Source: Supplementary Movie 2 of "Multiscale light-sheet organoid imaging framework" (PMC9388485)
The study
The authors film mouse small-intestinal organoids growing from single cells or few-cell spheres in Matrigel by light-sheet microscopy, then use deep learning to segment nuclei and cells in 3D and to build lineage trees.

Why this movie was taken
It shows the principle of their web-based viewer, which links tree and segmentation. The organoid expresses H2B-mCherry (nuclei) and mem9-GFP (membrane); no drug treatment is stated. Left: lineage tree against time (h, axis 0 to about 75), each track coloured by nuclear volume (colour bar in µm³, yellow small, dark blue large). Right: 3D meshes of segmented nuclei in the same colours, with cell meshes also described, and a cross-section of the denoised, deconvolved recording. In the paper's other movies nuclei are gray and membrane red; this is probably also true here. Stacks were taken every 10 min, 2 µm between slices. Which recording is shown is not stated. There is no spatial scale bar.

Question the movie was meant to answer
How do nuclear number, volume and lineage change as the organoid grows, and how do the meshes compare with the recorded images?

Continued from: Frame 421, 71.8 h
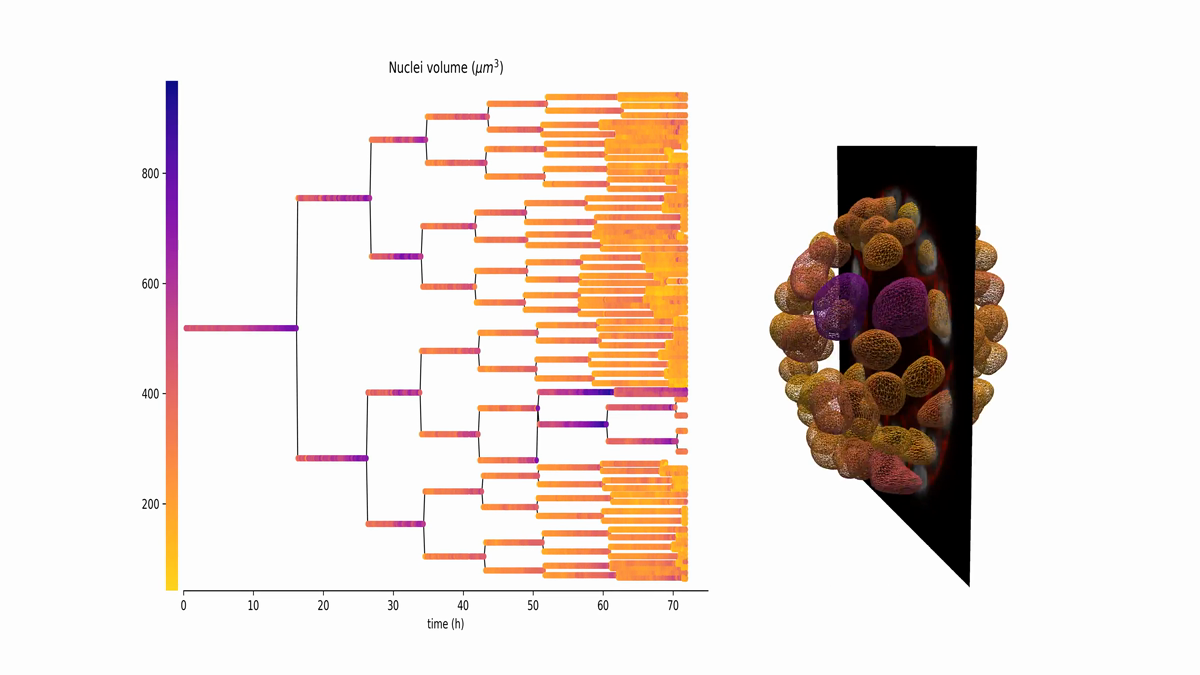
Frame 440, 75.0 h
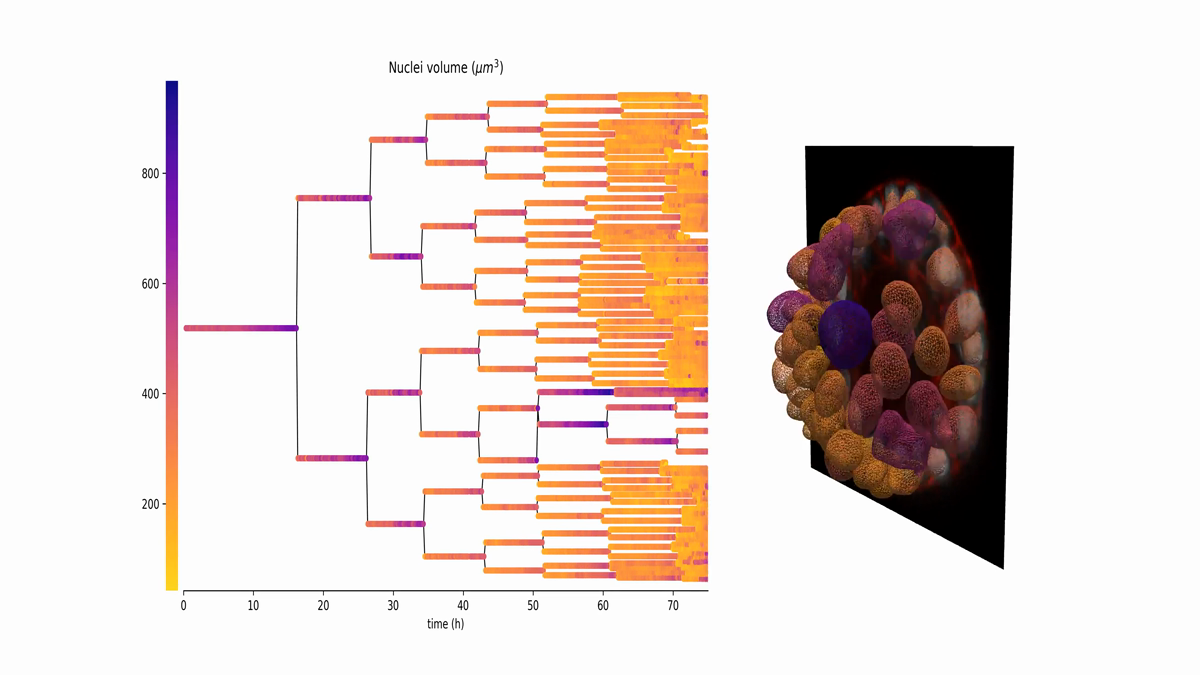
The organoid continues its seventh round of division as a shell-like epithelial cyst, with more late branches splitting up to about 74 h, so divisions are now spread across much of the cycle. Several further tracks, about four, also stop undivided between roughly 71.5 and 73 h, some of them small nuclei soon after birth. Cell death with shedding into the lumen or lost segmentation could explain them, and no dying nucleus is resolved here.

In the probably tetraploid family, the four daughters born near 70.5 h remain undivided and have grown to about 450–520 µm³, while their less advanced cousins' tracks stay dark. One large, rounded nucleus near the earlier enlarged pair finally codes at about 800 µm³ or more. This fits late-cycle growth before mitosis, but the jump is too recent to trust, and descent cannot be traced through the mesh.

Several other nuclei, often lumpy and touching neighbours, reach about 500–600 µm³ late, matched by dark spots at only the newest track points. Joined segmentations of crowded nuclei are more likely than new polyploidy, though some could be growing in interphase.

The section keeps nuclei along the rim, probable mem9-GFP outlining its outer edge, and a dim interior, supporting a lumen-bearing single layer. The outline stays smooth: by the end of the recording, no crypt bud is visible, and nuclear volume alone cannot identify a Paneth cell.

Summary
A mouse intestinal progenitor builds an epithelial cyst by repeated division, its nuclei enlarging in each interphase and halving their volume at mitosis. Times are from the tree axis. The founder stays flat near 450–500 µm³ until about 8 h, probably recovering from isolation, then grows to about 750 and divides near 16 h. Near-synchronous rounds follow at about 26–27, 34–35 and 42–44 h, giving four, eight and sixteen nuclei as the cycle shortens from about 10 to 8 h. Synchrony then loosens: the fifth round takes about 3 h, the sixth (56–63 h) about 6 h, and the seventh, from 66 h, is still spreading when the recording ends at 75 h. One sister pair probably fails cytokinesis at 42 h; its nuclei are segmented as one near 50.3 h, and a joint division then founds an enlarged, probably tetraploid lineage that keeps dividing. Nuclei move to the periphery around a central ring of membrane at 44–46 h, probably an early lumen, and by about 72 h the rim-and-dark-interior section supports a single layer around a larger one. From about 68.7 h several tracks end undivided, as cell loss or lost segmentation. No crypt bud is visible.

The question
The movie answers this partly. Number and lineage are clear: the 17.3, 35.0 and 48.3 h frames show one founder giving two, eight and eighteen nuclei, and the later tree reaches roughly 60 by 65 h before tracks become too crowded to count. Volume is readable as a trend. Ordinary newborn nuclei fall from about 400–450 to roughly 150–250 µm³, so individual nuclei shrink while total nuclear volume rises. The 75.0 h frame adds the enlarged lineage as an exception. Mesh agreement is only qualitative: meshes lie along the recorded nuclear shell but hide much of the section, some late nuclei look merged, and no accuracy measure or clear cell meshes are seen.

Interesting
First, one lineage probably became tetraploid through failed cytokinesis, then pooled chromosomes and kept proliferating. Confidence is moderate to fairly high: both tracks share one volume just before the joint division, and enlargement lasts over two further divisions, but fusion or a tracking error could start it. Bipolar division of binucleate cells gives near-tetraploid daughters in human epithelial cells [PMC5355243], and another movie of this study follows the progeny of merged nuclei into the lumen. Raw images at 42 and 50 h, integrated H2B intensity and chromosome counts would test this.

Second, division order appears inherited: the branch leading at 42 h leads again at 49, 57 and 66 h while synchrony decays. I am confident of the pattern, less of its cause. Sister cycle lengths correlate strongly in crypts of grown organoids too [PMC9708068]. Birth-time offsets, inherited cycle regulators or local signals could all produce it. FUCCI reporters and sister–cousin correlations across many organoids, compared with shuffled trees, would separate them.

Third, all four nuclei enlarged abruptly together near 30 h and stayed large until mitosis, dividing at about the same volume as the generation before. Coordinated growth or a lasting response to medium is possible, but a processing change is equally likely. Confidence is low. Re-segmenting raw stacks, checking acquisition logs and repeating with a DNA-replication reporter would decide.

